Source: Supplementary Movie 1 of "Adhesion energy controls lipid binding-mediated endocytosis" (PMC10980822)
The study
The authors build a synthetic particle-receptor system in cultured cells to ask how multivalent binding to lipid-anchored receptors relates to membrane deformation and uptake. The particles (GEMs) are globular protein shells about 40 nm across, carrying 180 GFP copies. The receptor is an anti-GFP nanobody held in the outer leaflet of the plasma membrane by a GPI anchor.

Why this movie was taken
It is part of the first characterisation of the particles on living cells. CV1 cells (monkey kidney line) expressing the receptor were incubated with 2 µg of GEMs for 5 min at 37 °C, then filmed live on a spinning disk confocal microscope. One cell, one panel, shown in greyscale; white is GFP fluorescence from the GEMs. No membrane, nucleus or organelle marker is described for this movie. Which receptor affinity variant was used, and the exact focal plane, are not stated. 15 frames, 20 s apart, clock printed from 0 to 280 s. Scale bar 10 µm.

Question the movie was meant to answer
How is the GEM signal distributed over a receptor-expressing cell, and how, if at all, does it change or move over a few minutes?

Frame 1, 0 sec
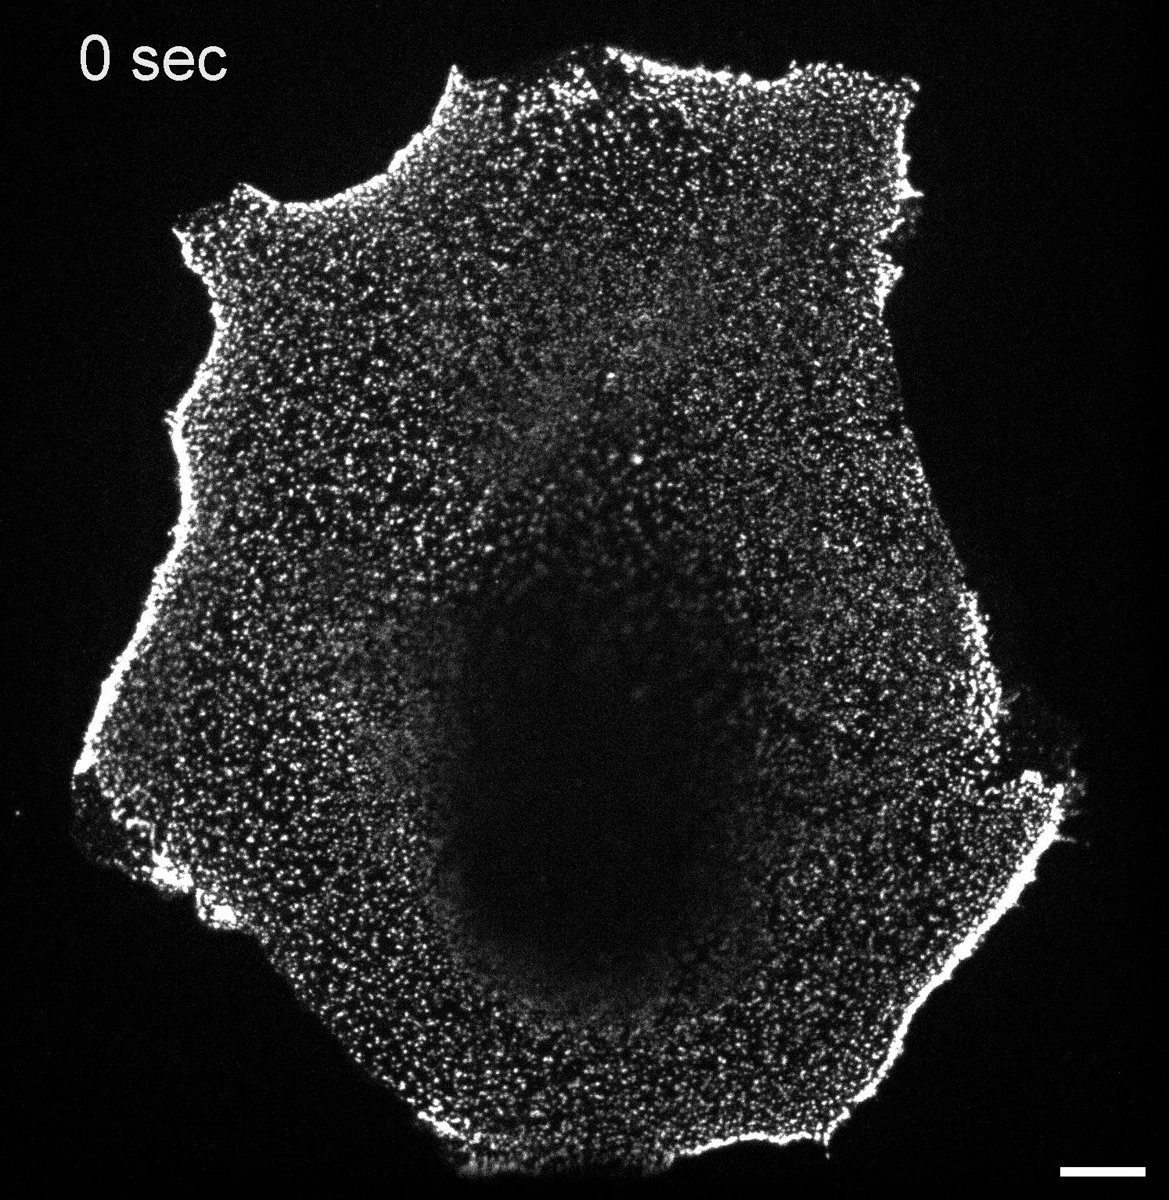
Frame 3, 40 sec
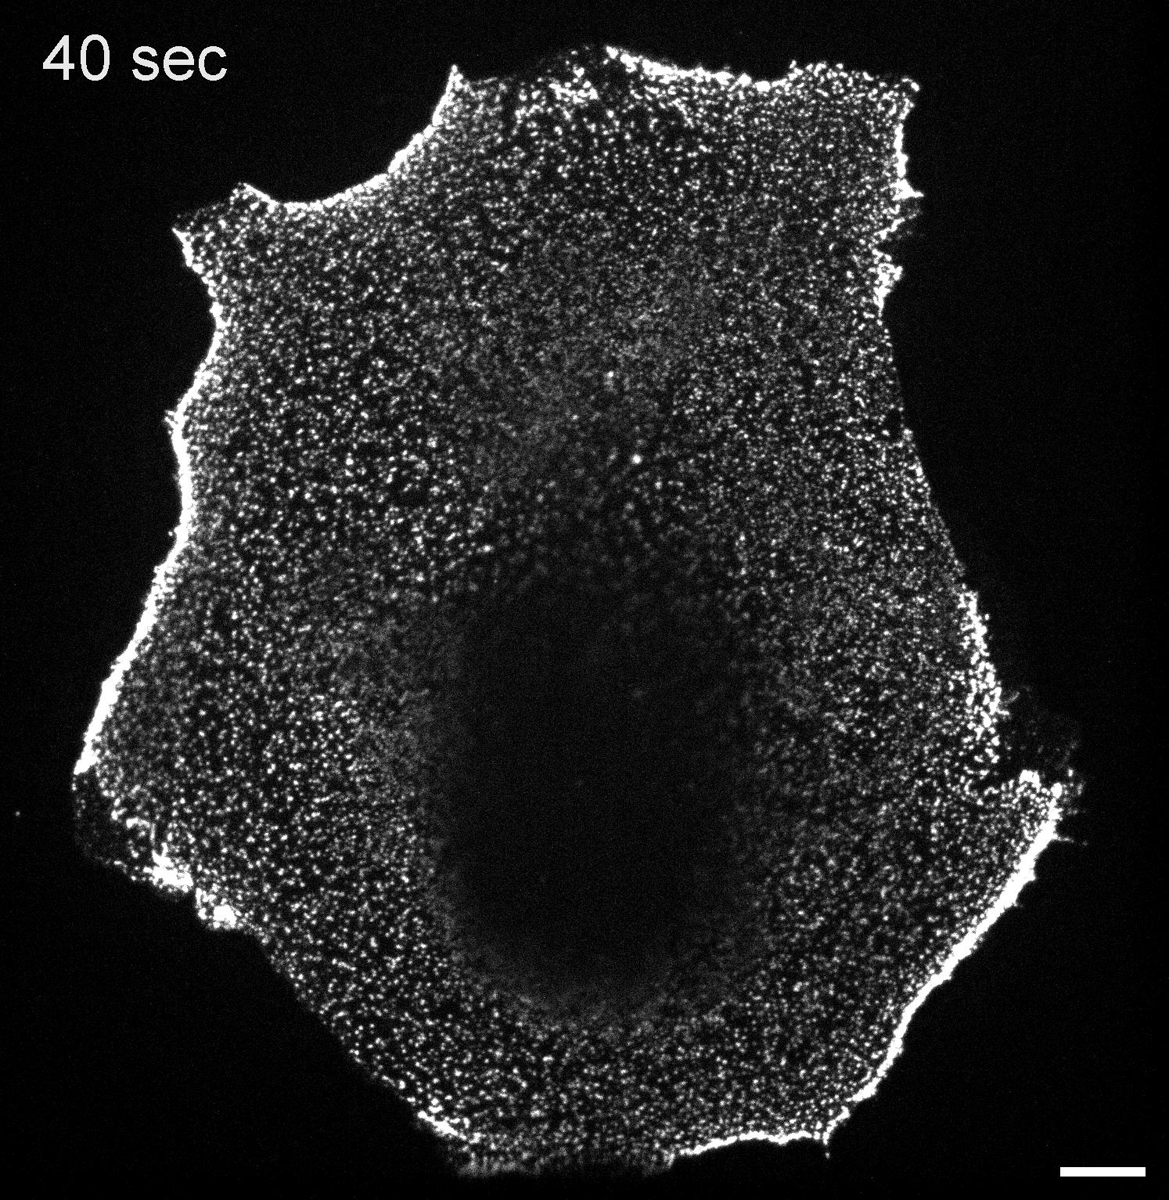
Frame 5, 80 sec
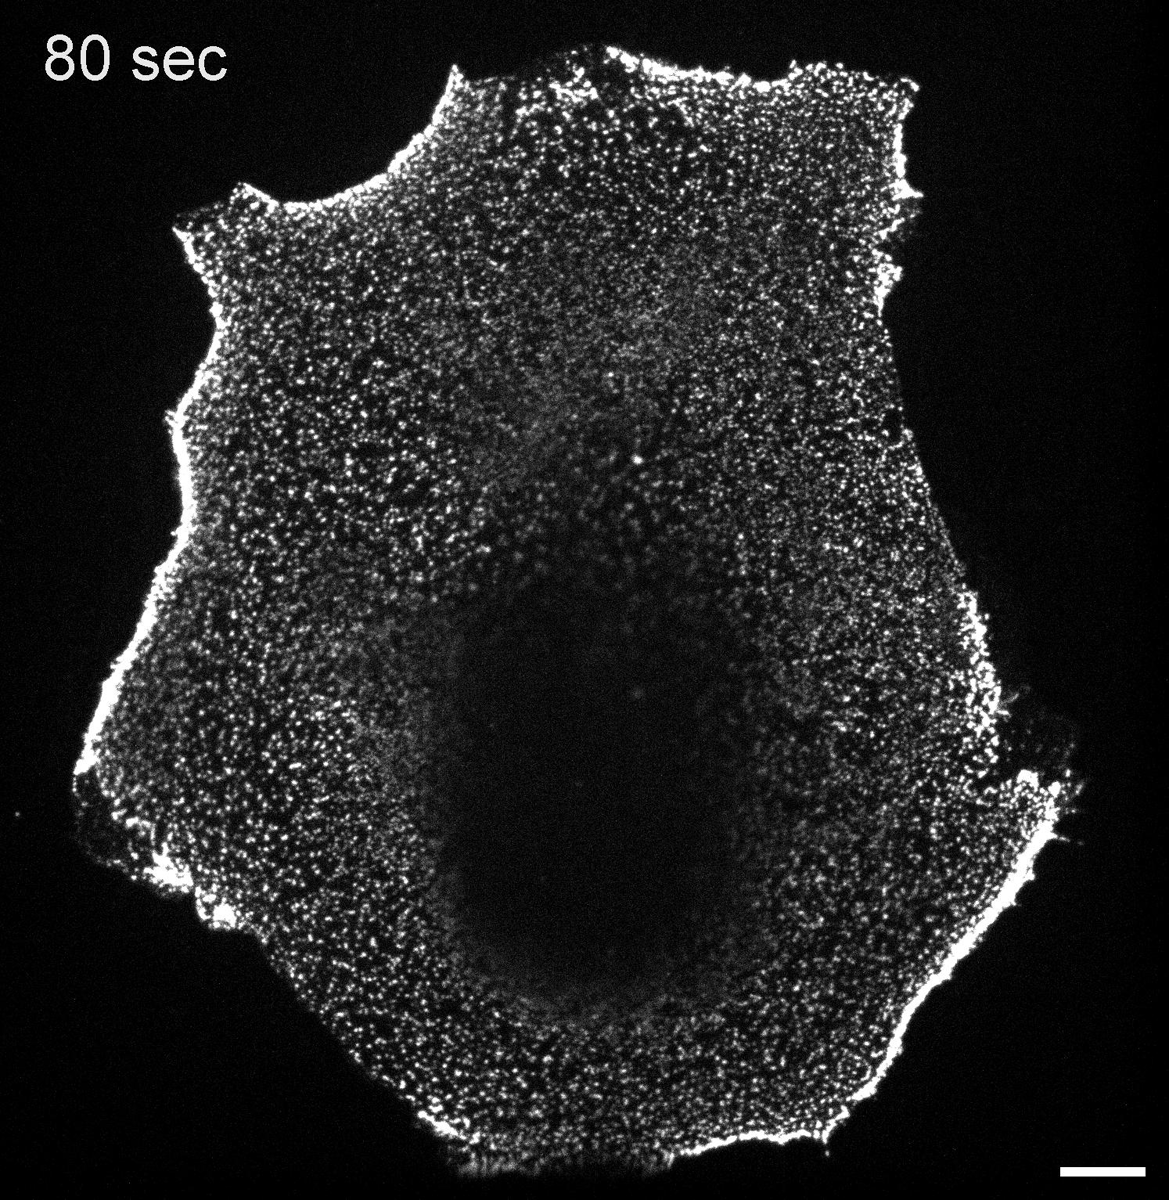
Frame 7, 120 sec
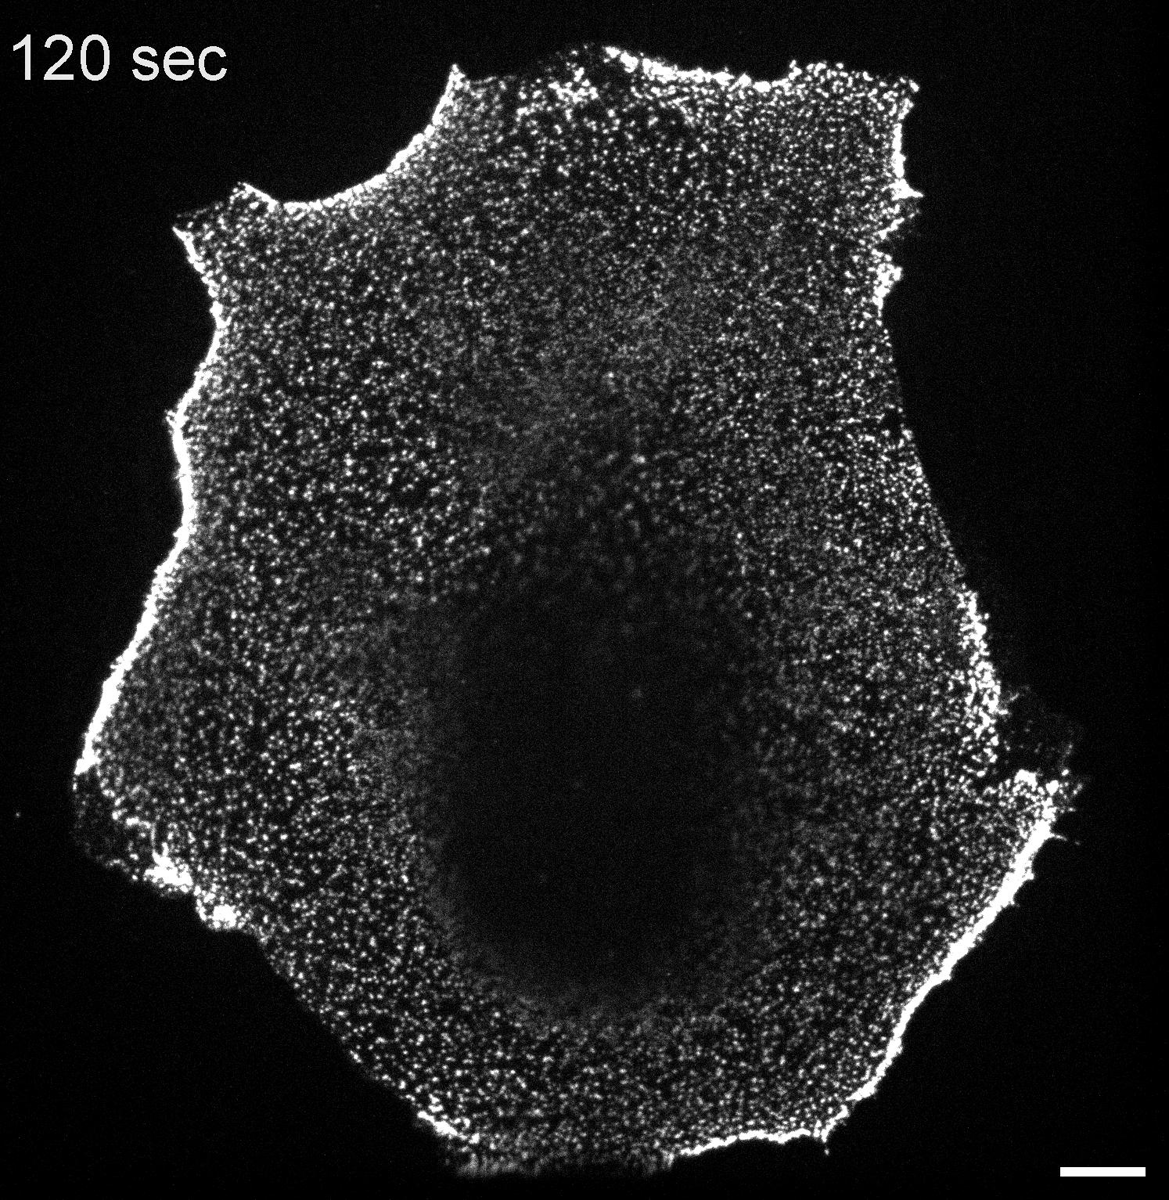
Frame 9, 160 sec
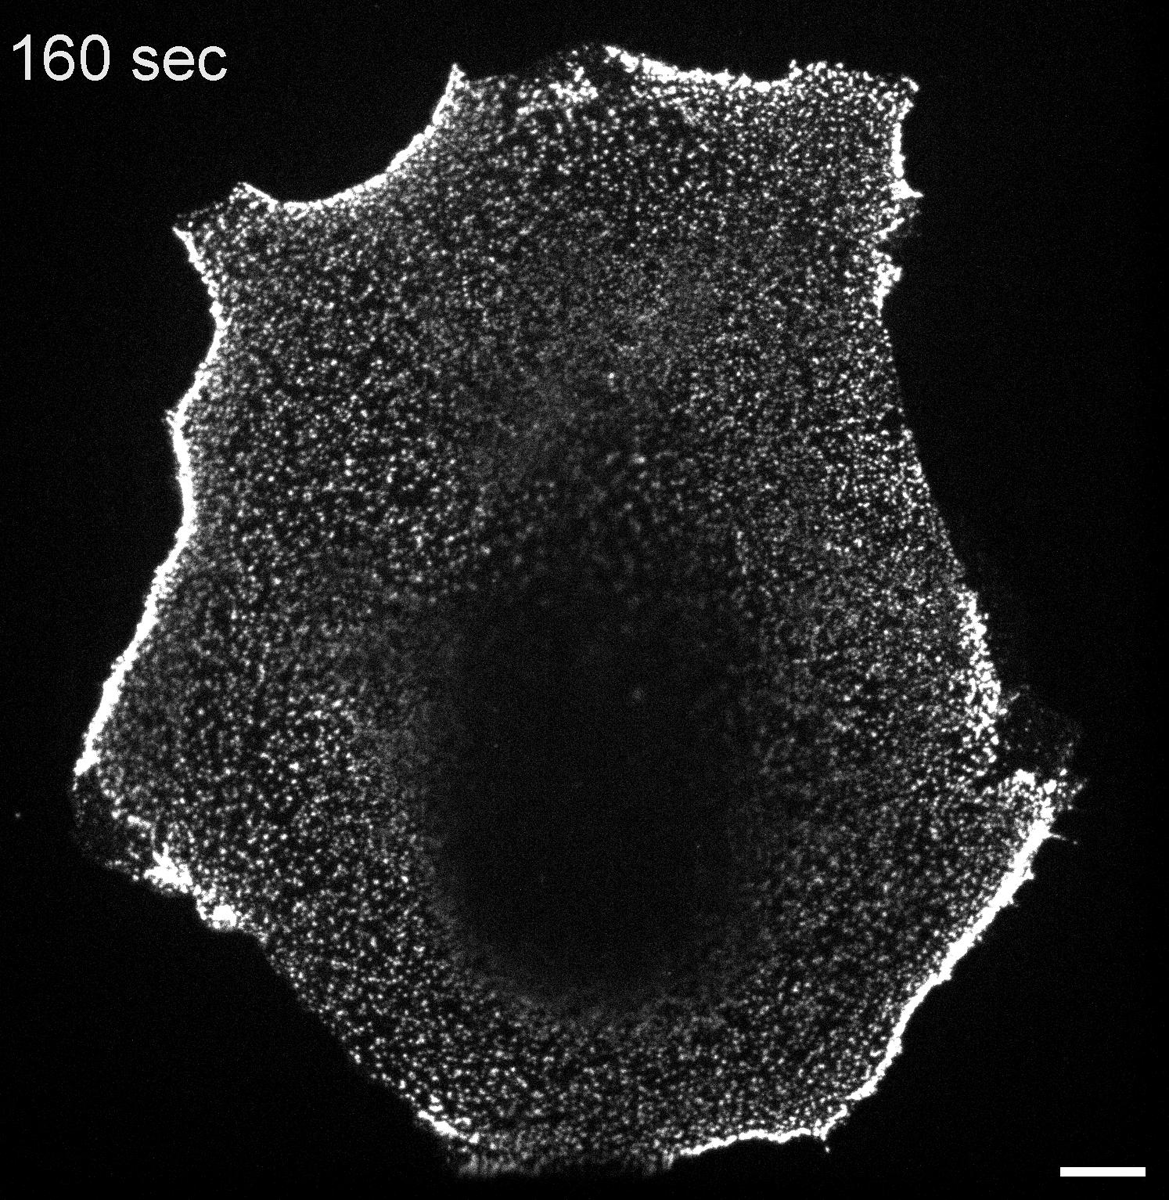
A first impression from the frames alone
The lamella stays GEM-poor beside a heavily loaded margin while its resolved puncta slowly increase. Seen: the boundary between dense margin and sparse lamella persists for 280 s, while resolved lamellar puncta roughly double and the rim becomes easier to see. Background knowledge: free GPI-anchored proteins should exchange across this distance quickly, so receptors alone should not hold such a boundary. Inference: nearly immobile multivalent GEMs may be unable to fill membrane formed after the particle pulse, so the label would act as a record of membrane age. Alternatives are low receptor density, a barrier at the lamella base, rearward flow clearing particles, or a thin lamella coming into focus.

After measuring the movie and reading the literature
Thin cell lobe stays nearly free of particles
In the one cell filmed, a thin corner lobe carries far fewer bound particles than the crowded margin beside it and gains mainly dim spots over five minutes, probably in part through focus drift, and the movie cannot show that the lobe is newly made membrane.

No test of cause could be run: this one cell has no receptor or membrane label, no z-stack, no filmed formation of the lobe and no second particle pulse. What follows is what one movie can show.

A flat monkey kidney cell is covered with bright spots of bound GEMs, but a thin lobe at its right corner has far fewer. The lobe is sparse in 15 of 15 frames, beside a partly saturated margin at least six to eight times brighter. That part of the observation stands. Two other edge regions are also sparse.

The increase is weaker than described. Lobe brightness rises by half while the body dims about 8%. Dim spots rise 1.6-fold, but the brightest go only from 7 to 8. A tighter mask gives a doubling. The gain is clear in only one of three sparse regions: the left lobe stays flat and the strip above the right lobe gains slightly.

Focus probably contributes. Fine detail fades in five of five body patches and the dark nuclear zone widens at most thresholds. But it shrinks at the lowest threshold, and individual lobe spots neither brighten nor sharpen together.

The spots creep inward: 18 of 21 right-lobe tracks and 14 of 20 left-lobe tracks, with the longest at 1-3 nm per second. The margin beside the right lobe retracts; the lobe's own edge stays put. This favours ordinary inward carriage of slow particles. Against that, the speed is too low to clear the lobe within the film, the lobe gains particles, and its spot pattern is less stable than the body's, 0.21 against about 0.5 over 14 frames. The gain is strongest near the free edge, but its profile from the loaded margin is irregular, so sideways filling is not excluded.

The membrane-age idea needs a sheet grown after the particles were given. No growth is filmed, and the passages read state no wash for this movie. EGFP reaches the edge in other cells, but those were labelled at 4 C. In Fig. 2E-F GEMs also reach the edge.

The paper shows this same cell in Fig. 2B without comment on the lobe, and its authors call the particles slow but did not quantify motion. Several supplementary images, including S3C and S7, were not viewed. Slow, confined and rearward-drifting virus particles are well known (PMC2777510). What remains is one cell with a particle-poor edge and a small gain confounded by focus; its cause cannot be told.

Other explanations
Probabilities 1, 2b, 3 and 4 concern the sparse zone; the others concern the increase and may overlap.
1. Membrane-age record (about 12%). For: persistent sharp boundary, slow puncta. Against: formation not filmed, free edge does not advance, no wash stated for this movie in the passages read, pattern in the lobe is less stable than in the body. Decisive tests cannot be run.
2a. Focus contributes to the increase (about 65%). For: contrast falls in 5 of 5 body patches, dim-spot bias. Against: flat left lobe, uneven puncta, 0.25x threshold reversal.
2b. Optics alone explain the sparse density (about 18%). For: lobe puncta are half as bright as body puncta, as defocus could give. Against: a 6-8x step between adjoining edge regions.
3. Low receptor density in the lobe (about 20%). For: not measured in this cell. Against: Fig. S5A EGFP reaches the edge in the strong binders, but other cells at 4 C.
4. Barrier at the lobe base (about 5%). For: sharp step. Against: slow particles predict the same; untested.
5. Filling from the loaded margin (about 15%). Against: gain is not concentrated beside it; but the profile is irregular, with +8.7 at 8-12 px from the margin, so not excluded.
6. New binding from solution near the rim (about 20%). For: gain and some late tracks near the free edge. Against: ruffling or focus look the same; wash status unknown.

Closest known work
Nearest opened: PMC2777510 (passages), a review of virus motion on the plasma membrane: diffusion, confinement and retrograde actin-coupled drift, including polyomavirus-like particles and SV40 on gangliosides. Same: slow, confined or inward-drifting lipid-bound particles. Left as new: only the sparse lobe beside a loaded margin for GEMs on a GPI nanobody, in 1 cell.
PMC10980822 (opened, source): same cell, slow multivalent particles; no lamella analysis in passages read.
PMC5299216 (not opened; abstract opening): actin-driven retrograde movement of a bead on a fibroblast lamellipodium; different particle and receptor.
PMC2518865 (not opened; abstract opening): papillomavirus confinement, slow drift and transport along protrusions.
PMC3828148 (not opened; abstract opening): receptor concentration and diffusivity control multivalent SV40 binding.
From memory, not found or tested: classical rearward particle movement on fibroblast lamellae and clearing of cross-linked receptors from active edges (searches 30-32 did not retrieve them).

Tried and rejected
Stage drift and splicing: rejected. Background noise as puncta: 0 detections. Global brightening: body falls about 8% while lobe rises. Lobe-edge advance: no trend. Simple filling front from the loaded margin: not seen, but irregular profile does not exclude it. Focus change: not rejected; evidence mixed. Raw-threshold tracing of the faint edge: too noisy, replaced by averaged edge profiles. Gaussian fits to dim puncta: noisy, rough check only.
Corrected from the first draft: body contrast fall is 13-21%, track speed of long tracks is 1-3 nm/s, and the 0.25x dark-zone reversal and low lobe pattern correlation, which go against my reading, were omitted.

